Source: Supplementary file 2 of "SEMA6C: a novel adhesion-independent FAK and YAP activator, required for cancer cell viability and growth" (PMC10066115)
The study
The authors lower or raise Sema6C expression in cultured human cancer cell lines (pancreatic, colorectal, ovarian, breast) and examine cell growth, shape, motility and intracellular signalling.

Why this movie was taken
It appears to belong to the time-lapse assay of spontaneous motility, comparing control with Sema6C-overexpressing cells. It is one of two supplied movies; the caption does not say which condition this one shows, nor the cell line (probably BxPC-3 pancreatic adenocarcinoma). Cells were seeded at low number in a chamber slide and loaded with CellTracker Green CMFDA, a dye that fills living cells (green). Single panel, confocal, 20x objective. Methods state one image every 3 min 9 s for 4 h in total, with a field of 604.7 µm per side; whether the movie shows all of this is not stated. A clock in hours is printed at top left and reads 00:00 in both the first and last usable frames, so the movie may loop. Scale bar length not stated.

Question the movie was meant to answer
How do individual cells move and change shape over time without an added stimulus?

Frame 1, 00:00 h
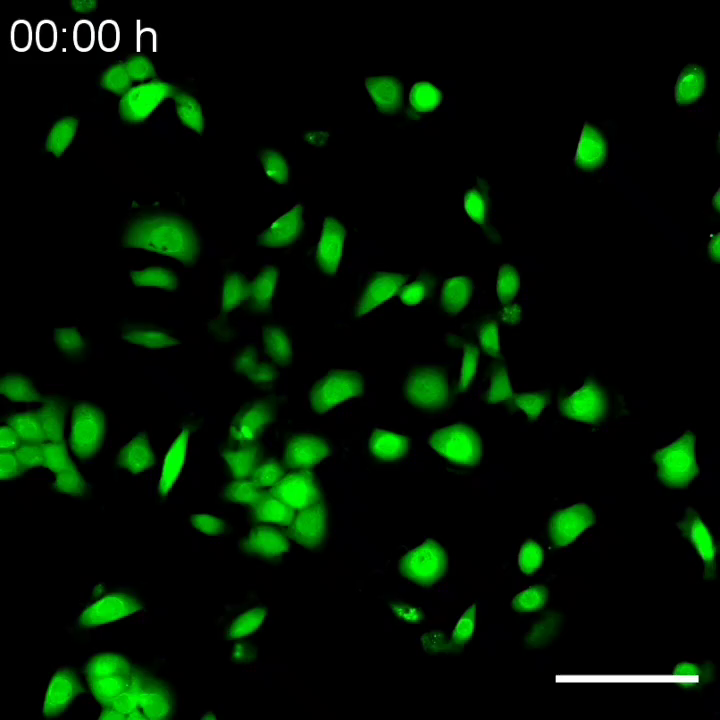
These are human carcinoma cells, probably BxPC-3 pancreatic adenocarcinoma, seeded sparsely so that each can either crawl alone or hold on to neighbours. A crawling epithelial cancer cell generally pushes out a thin, actin-driven lamella at its front, grips the substrate through integrin adhesions and pulls in its rear by actomyosin contraction, while cadherin junctions tend to hold cells in islands. Sema6C, a transmembrane semaphorin, could influence this machinery through its signalling, and the experiment asks how cells move and reshape without an added stimulus; which condition this is remains unstated.

Living cells trap CellTracker once their esterases and thiols process it, so the signal reports dye-filled cell volume: thick bodies are bright, thin lamellae faint.

The population is attached and mixed in shape. Some cells sit in tight islands, pressed along shared borders, while many are single. Several singles look polarised: crescent-shaped cells have one broad edge fading outward, probably a lamella, and others are spindles or teardrops with tapered ends, though direction of travel cannot be read from one frame. A compact, very bright round cell may be entering division or weakly attached, and a few small, speckled bodies are probably damaged cells or fragments.

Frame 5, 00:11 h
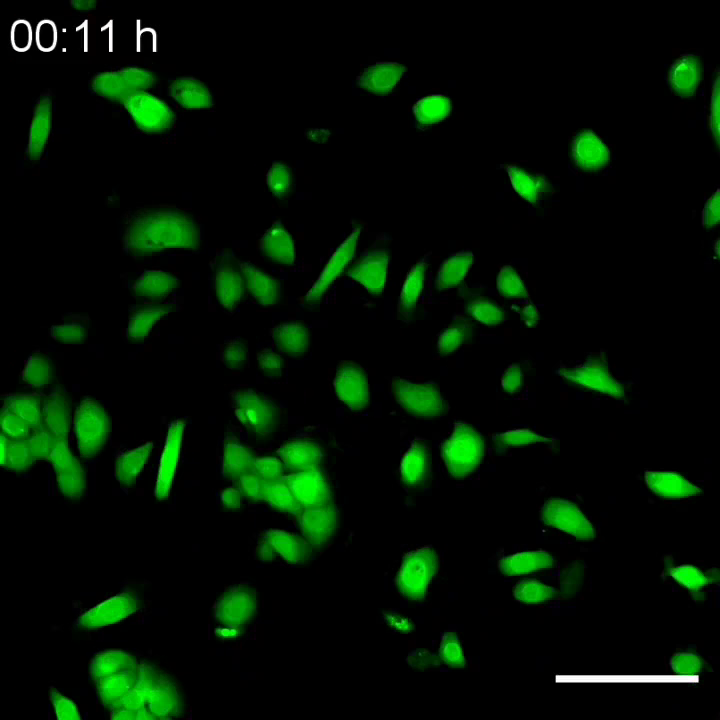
The solitary cells are actively remodelling their shape while the islands largely hold, as expected if cadherin junctions restrain neighbours and each free cell runs its own cycle of protrusion, adhesion and rear contraction. A stellate cell narrows into a spindle, a compact neighbour becomes a broad, pointed triangle, and a teardrop cell has apparently shifted by more than its own length. Directions differ between cells and average out, so this looks like unguided crawling.

Contacts also turn over: in the small upper group, a thin bridge to one cell is gone and that cell now sits apart, and a gap begins to open above the lower cell of the central island. The large crescent cell barely travels, so polarised shape alone does not ensure speed. Most speckled bodies move little, but one below an oval cell shifts and stretches where that cell's tapered end reaches it, so it may be tethered or alive. The very bright round cell has become oval without dividing, making weak attachment likelier than mitotic entry.

Free cells shift by a median of about 11 µm if the whole field is shown, near 1 µm per minute by the clock. That is slightly above the peak of about 0.8 µm per minute reported for migrating MDCK epithelial cells [PMC3422298], and not every cell match across this one jump is certain.

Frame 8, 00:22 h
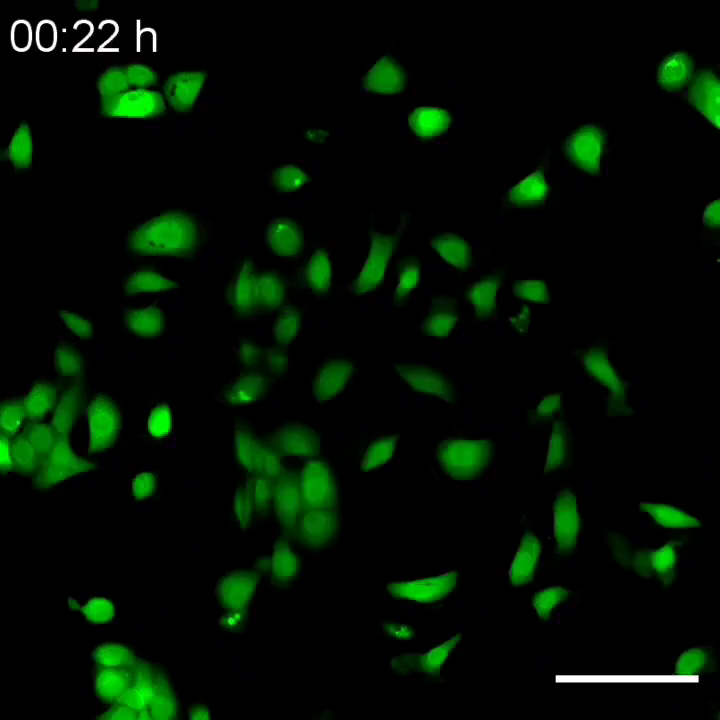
Cell-cell cohesion is loosening in the central island: gaps open between its members, several cells appear as narrow ovals, and the cell at its lower edge now sits farther out. Probably junctions are yielding as cells pull against their own substrate adhesions. The island also dims by about a third, but isolated cells around it dim as well, so a focus or illumination change is likelier than thinning, and it makes the narrow outlines less certain. Contact loss is not one-way, since the cell that had left the small upper group now lies close to it again.

Among the solitary cells, contraction and extension alternate. The lower-left spindle has apparently rounded up, trailing a thin tail, as when actomyosin pulls in the body before the rear adhesions release. Another cell lengthens from an oval into a crescent, and an edge cell of the left island extends a pointed protrusion. The large crescent cell again stays nearly in place, so reshaping and travel remain separable.

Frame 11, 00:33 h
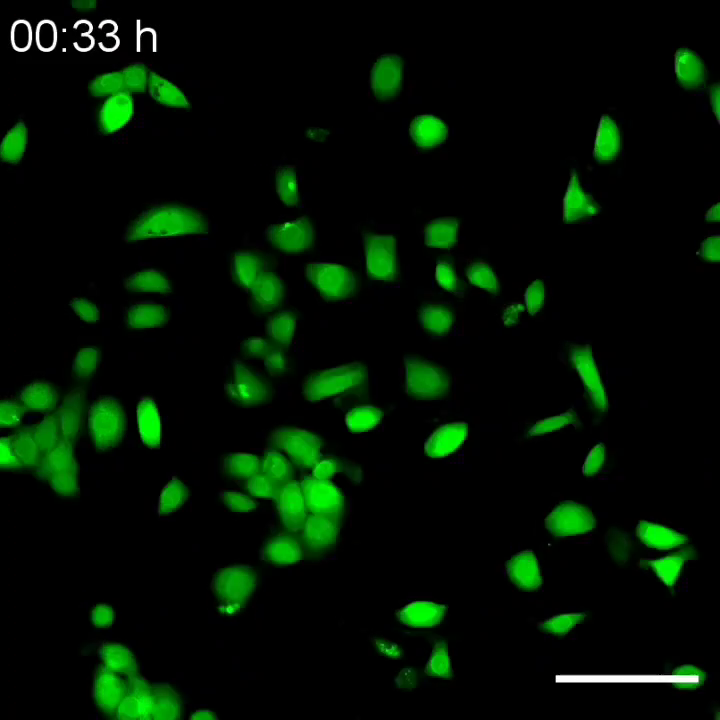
The central island pulls itself back together: its members are rounder, the gaps have largely closed and the lower-edge cell abuts its neighbours again. Junctions probably stretched under traction without failing for good, so the loosening I described was transient. Nearby single cells brighten too, so focus probably contributed to both the dimming and the recovery. A small bright cell with a faint skirt now sits on the island's flank; its origin is unclear.

Among single cells, contraction is prominent. The lower-left cell has lost its tail, fitting rear release, and several elongated cells become compact, probably through actomyosin shortening. Others extend: a bright oval lengthens, and the large upper-left crescent flattens further while staying put.

In the small upper group, the returning cell now touches a neighbour as the bright member swings outward while still attached, so contacts are remade as well as lost.

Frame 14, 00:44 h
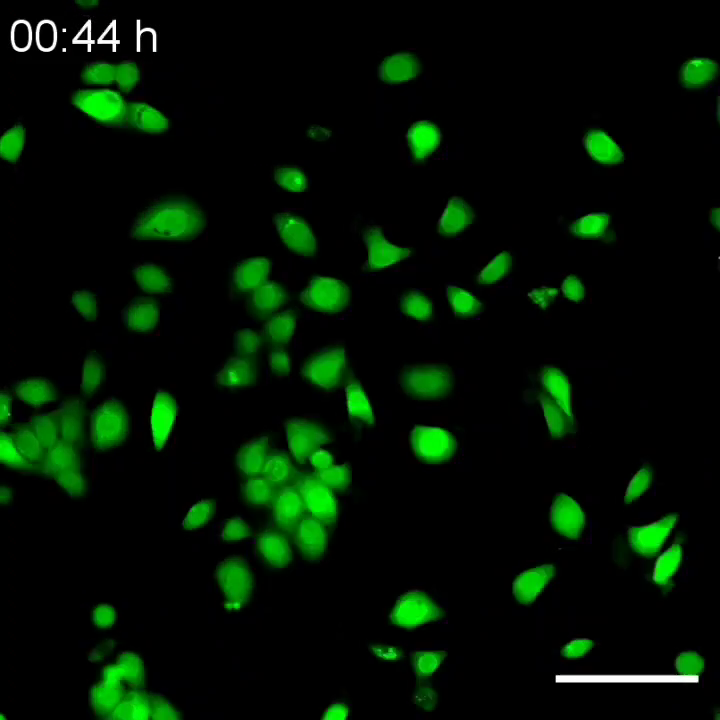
Free cells are now meeting and aligning, so contact formation outweighs separation in several places. Two slender cells on the right have come to lie side by side along their long axes, and below the centre a stretched cell shortens into a wedge whose tip meets its newly elongated neighbour. Chance collision, with adhesion or mutual guidance holding the partners, would suffice; directed attraction cannot be inferred.

In the small upper group, the returning cell now abuts the bright member, while a gap opens between that member and the other pair: the cells trade partners rather than scatter. The central island remains cohesive despite small internal gaps.

Shape cycling continues. A blocky cell draws out three points, a triangular one retracts into an oval, and the large crescent deepens without travelling.

At upper right, a speckled body again shifts along with the cell beside it, so it may be tethered and dragged, or still motile.

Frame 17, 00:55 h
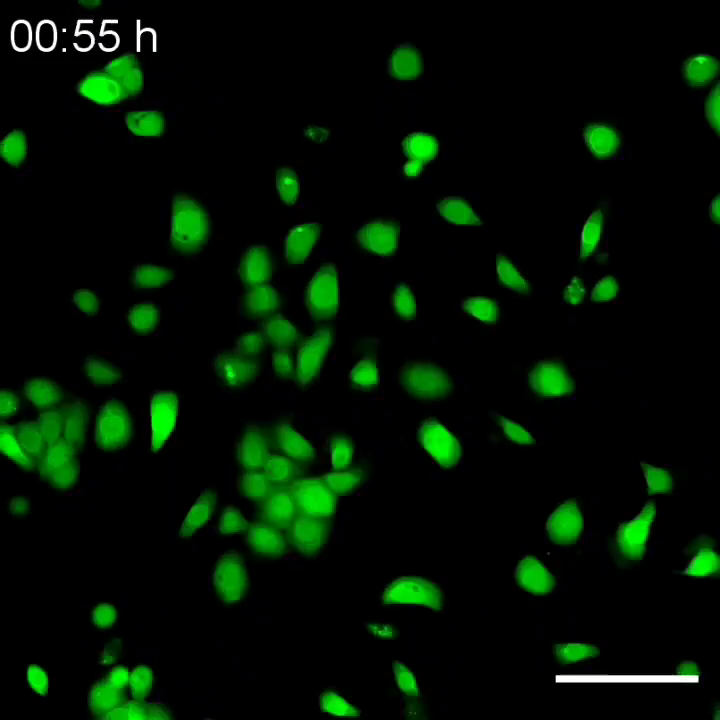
Free cells are exchanging partners: most of the new contacts end within one recorded step, and one cell that leaves a partner gains another. The two slender cells that lay side by side have come apart, probably leaving one compact cell and one thin spindle. The wedge and its neighbour below the centre have also parted, but the wedge now lies elongated against the cluster above the central island. At lower right the touching pair has separated too; the faint patch beside one partner is probably a separate, poorly loaded cell, since a dim cell has lain nearby since the start. Contact inhibition of locomotion, in which touching cells collapse protrusions and repolarise, could explain the partings; so could weak adhesion between crawling cells. Established junctions hold better, as the central island stays cohesive. In the small upper group, the bright member rejoins the pair and the returning cell is left alone again.

The large crescent has apparently turned about a quarter, as if its front were reoriented, while a teardrop below the centre broadens into a similar crescent. A speckled body again shifts together with its neighbour, strengthening the case for a tether.

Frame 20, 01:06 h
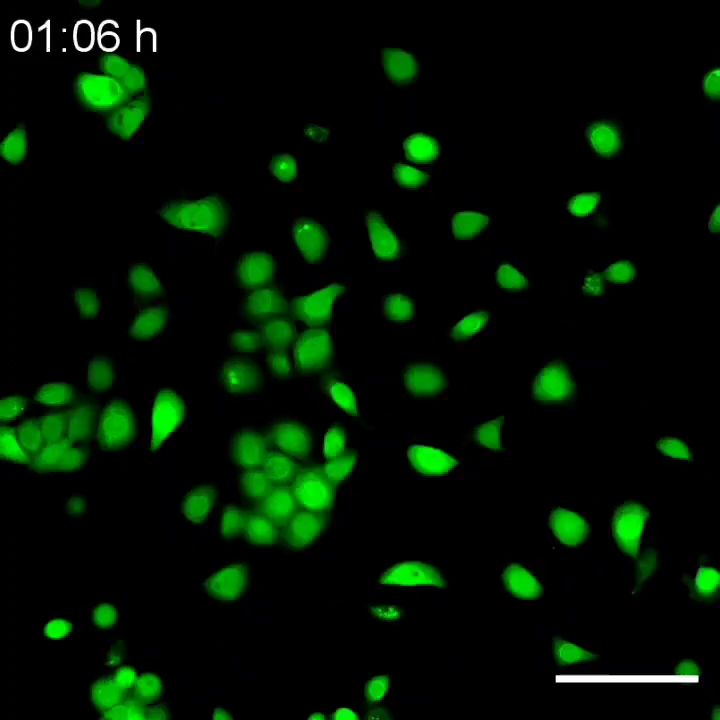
Several free cells now show which way they travel, linking lamella to movement. The spindle right of centre had a faint apron on one side, and its body now lies there as a fan, with the opposite, probably rear, edge drawn in between two points. The crescent below centre advances toward its convex side while its trailing edge flattens, as broad actin protrusion with rear contraction would produce. The large upper-left crescent has turned and tapered at one end, probably a rear still pulled by adhesions.

In the small upper group, the separated cell stretches onto the bright member again, so contact loss there remains reversible. The central island's members are compact and cohesive. A small bright body beside the bright oval cell has expanded into a crescent with a dark border between them. The oval keeps most of its dye signal while the newcomer adds about half as much again, so a small cell that had lain against or under the oval is likelier than a division.

Two speckled bodies follow adjacent cells, one reached by its neighbour's pointed end, which favours tethering, while another stays put.

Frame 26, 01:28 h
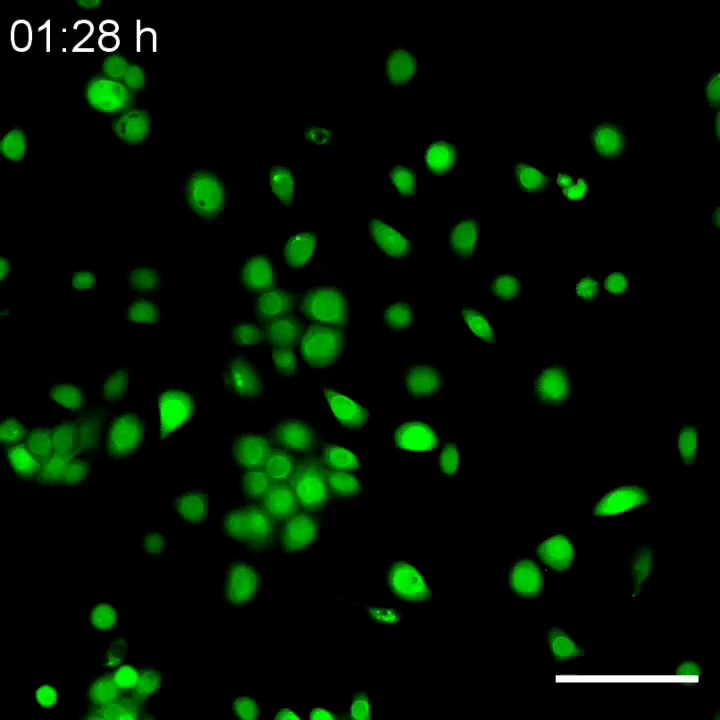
Retraction dominates this interval: cells that had committed to a front or tail give it up, and the median area of free cells falls by about 15%, probably as actomyosin contraction outweighs actin protrusion. The large upper-left crescent becomes a smooth oval, the crescent below the centre becomes compact with little further travel, and the pointed cell of the cluster above the central island rounds up against its neighbour. A broad front is therefore no guarantee of persistent movement. The fan-shaped cell right of the centre is a partial exception: it loses both rear points and first moves the way its convex side faced, which supports lamella-led travel, then bends its path past a bright neighbour.

At upper right, a small bright round body appears beside a cell and is lobed and fragmented 11 minutes later. This suggests apoptotic blebbing rather than division, though its origin is unclear.

The lower-right teardrop moves off while the faint speckled cell beneath it stays put, which weakens my tether idea there. A round bright lower-left cell apparently shifts about two and a half diameters, perhaps drifting while loosely attached.

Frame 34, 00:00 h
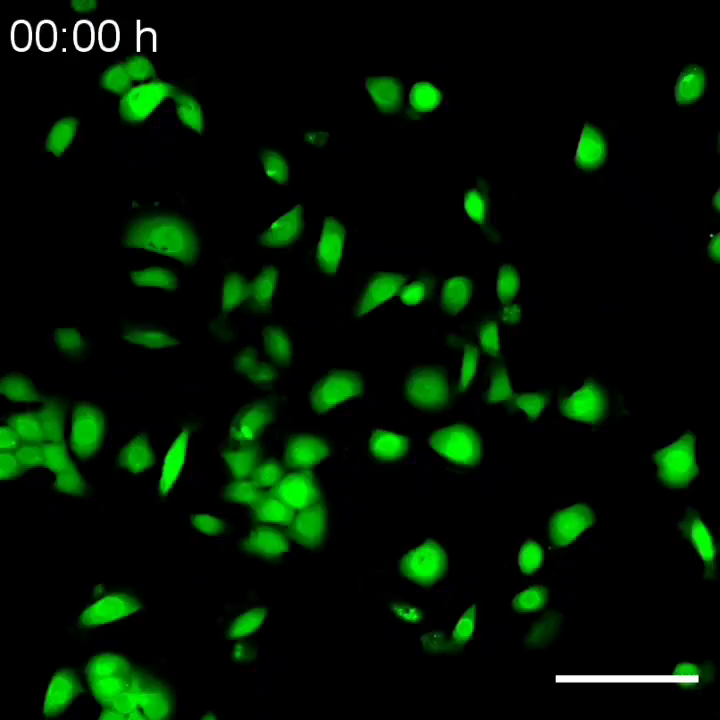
The apparent re-spreading here is not a recovery: the clock returns to 00:00 and the opening arrangement reappears unchanged, so the movie has looped. The last real change runs to 01:50, when retraction continues. The bright teardrop left of the central island loses its point by 01:39, the pointed cell above the island becomes compact by 01:50, and the bright spindle at lower right shortens, probably as contraction and adhesion release outpace protrusion. In the small upper group, a gap opens at 01:39 and closes again, while the central island stays cohesive.

Set against the restored start, the population has shifted from crescents, spindles and pointed cells toward ovals and rounds: free cells cover about a third less area, their typical length-to-width ratio falls from 1.6 to 1.3, and their median step between time points falls by about half. The retraction I placed in one interval is thus part of a longer trend of rounding and slowing. The companion movie also shows cells shrinking and slowing over the same clock times, so a shared cause such as light stress, cooling or medium conditions is likelier than something particular to these cells; a focus shift may also hide thin lamellae. Above the central island, loose pairs have given way to a compact cluster, suggesting that contacts can accumulate.

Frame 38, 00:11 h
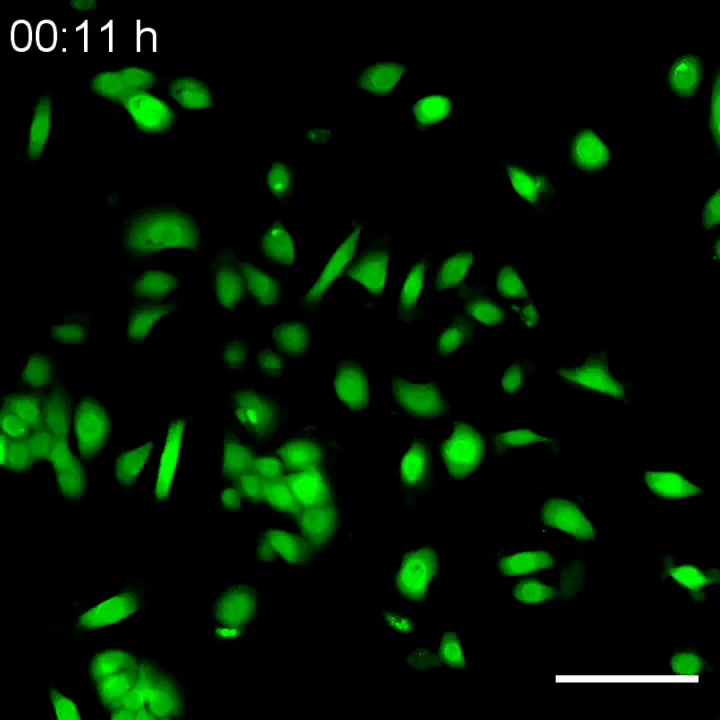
The cells repeat the opening interval because the movie is replaying it: the stellate cell again narrows to a spindle and the small upper group again loses its bridge. This confirms the loop and is neither recovery nor a second round of motility.

A second look does show contacts among free cells breaking from the very start. Right of the centre, cells joined tip to tip in a loose chain end up as separate ovals and a spindle, while the broad cell beside them becomes a three-pointed triangle. Probably each cell's traction on its substrate adhesions overcame a narrow, weak junction, although individual matches are uncertain. The large round cell nearby takes on a crescent shape, so polarity can apparently arise within 11 minutes without an added stimulus.

The central island also starts loosening here, with a gap opening above its lower cell, so its junctions are already under strain before the wider gaps at 00:22.

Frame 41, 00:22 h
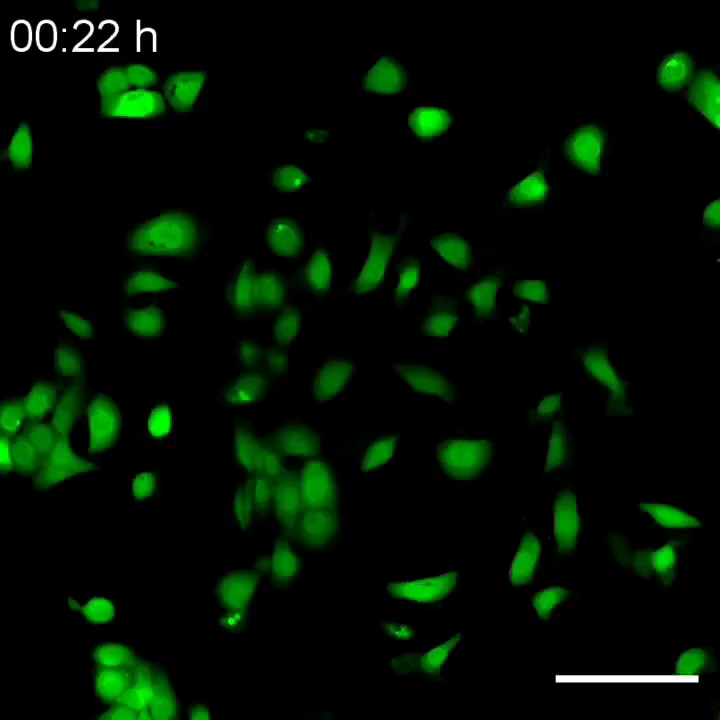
The replay returns to the interval in which free cells settle competing protrusions into one axis while others contract; this is the same motility, not a new round. The three-pointed cell right of the centre loses its triangular outline and becomes a long body with a faint, broad end, probably a lamella. One front may be winning, as in other migrating cells where Rac-driven protrusion and membrane tension suppress rival edges. The large round cell below the centre becomes a half-moon, though its flat edge is sharpened by video compression, and the one beneath it flattens into a long crescent, so polarity again emerges without a stimulus.

Contraction runs alongside: the bright spindle between the two islands apparently shortens into a compact oval, probably by actomyosin pull after adhesions release.

Gaps again open within the central island, but single cells around it dim too without spreading noticeably, so the dimming comes from focus or illumination and only the changed positions and gaps speak for loosening.

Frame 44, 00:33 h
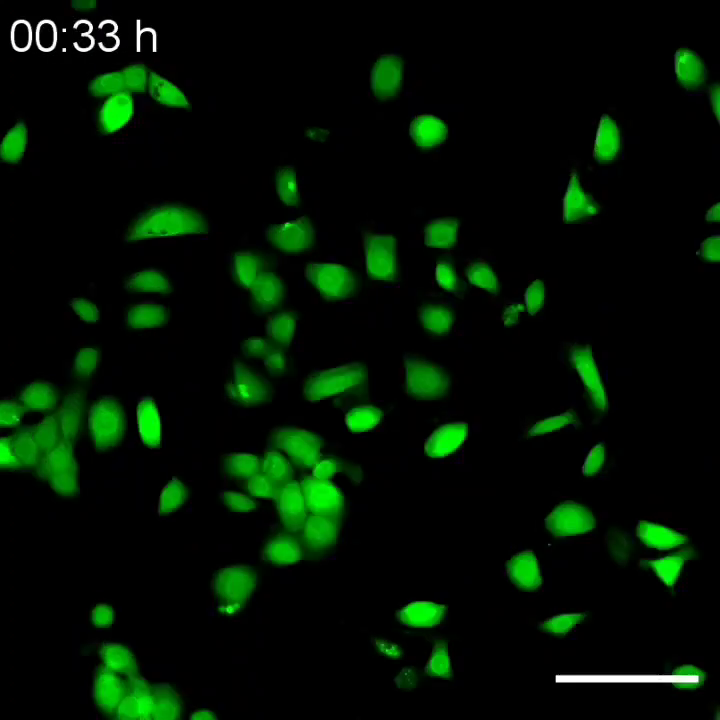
The replay returns to the contraction step, and it shows that the polarity cells had just acquired is short-lived. The half-moon cell below the centre becomes a compact, pointed oval, and the long crescent beneath it shortens by roughly a third. The long cell on the right loses most of its faint, broad end and narrows into a rod, so my idea of a winning front needs softening: that protrusion did not last. Probably actomyosin contraction outpaces actin assembly at the front, though the intermediate steps are not captured.

Contraction is not universal. At lower right a cell draws out three points and meets its slender neighbour. The two-pronged cell above the centre becomes shorter and broader, probably by pulling in its prongs; its square corners follow compression blocks and are not a real shape.

Contracted cells could look brighter because they are thicker, but the central island brightens too, again favouring focus or illumination. Below the centre, a speckled body separates from its teardrop neighbour, so any tether there was weak or absent.

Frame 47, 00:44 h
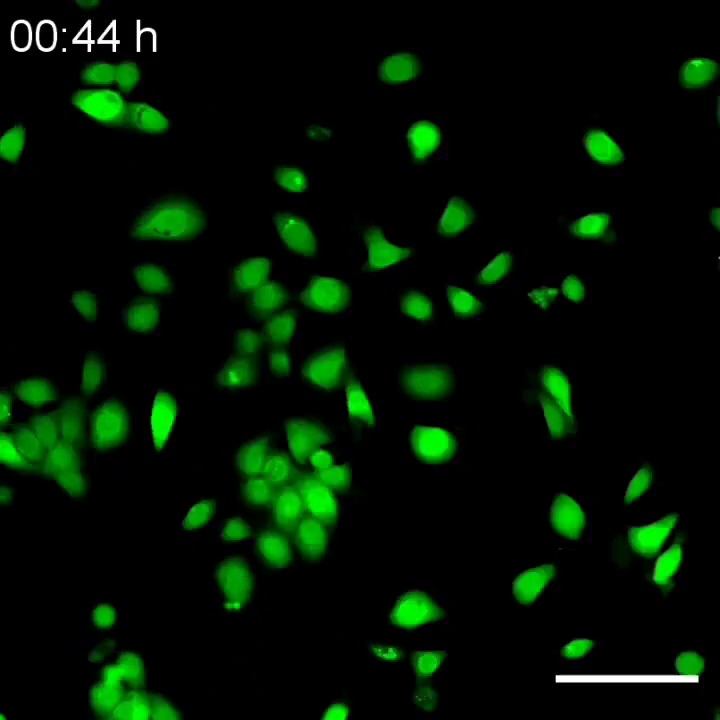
In this replayed interval many single cells re-aim their long axes, suggesting that polarity can be reset within 11 minutes rather than held. At the top, two upright ovals come to lie crosswise, and the teardrop cell below the centre inverts, its narrow end now opposite. Turns differ between cells, so no shared cue is evident; probably old protrusions collapse as new ones form, although whole-cell pivoting is possible.

Contact need not stop reshaping. In the touching lower-right pair, the three-pointed cell apparently narrows to a spindle while its slender neighbour broadens and draws out a point, yet they stay together.

The central island keeps its core but its margin is mobile: a small left-hand member now sits outside it. Beside the small bright flank cell, a compact body replaces the faint skirt, so the skirt probably belonged to a second, thin cell.

The inverted teardrop's tip now reaches a faint speckled body, so the separation I used against tethering was not lasting, though chance contact remains possible.

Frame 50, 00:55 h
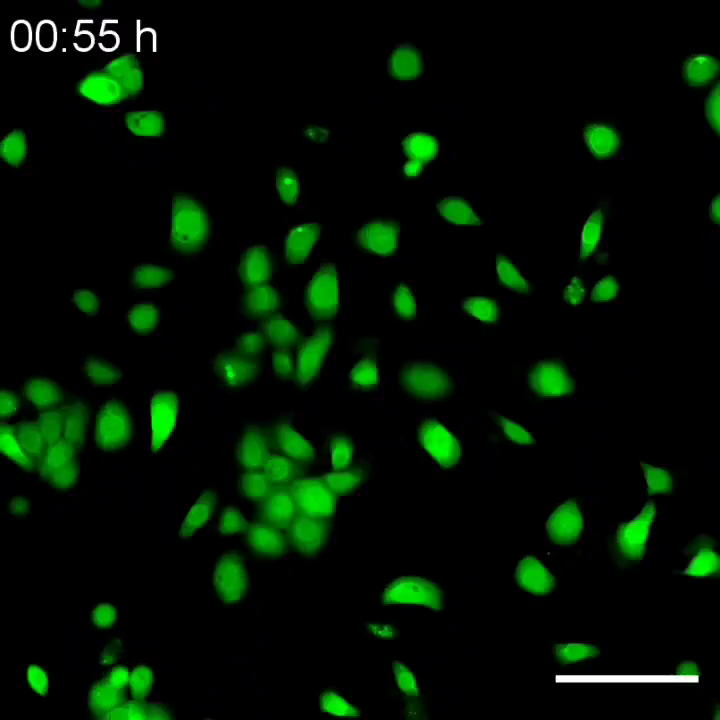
In this replayed interval, cells that lose one contact can gain another, and the pair above the central island shows the two halves of the exchange. The larger cell of the parted pair elongates into a spindle lying against the neighbouring cluster. Its former partner draws its pointed lower end into a compact body and shifts toward a faint apron, probably a new lamella on the opposite side from the lost point. Repolarisation after contact would fit, as would simple rear retraction.

The small round cell on the central island's flank becomes an upright oval and moves outward, while the compact body beside it flattens along the island's edge. The island's margin is thus remodelling while its core stays joined.

Near the top, a bright teardrop becomes rounder, and a small bright body now touches it where its point had been. Together they give more dye signal than the teardrop did alone, and a faint body lay at that flank at the start, so a small cell that had been overlapped is likelier than a bleb or pinched-off tail. Partial saturation of the bright cell keeps this tentative.

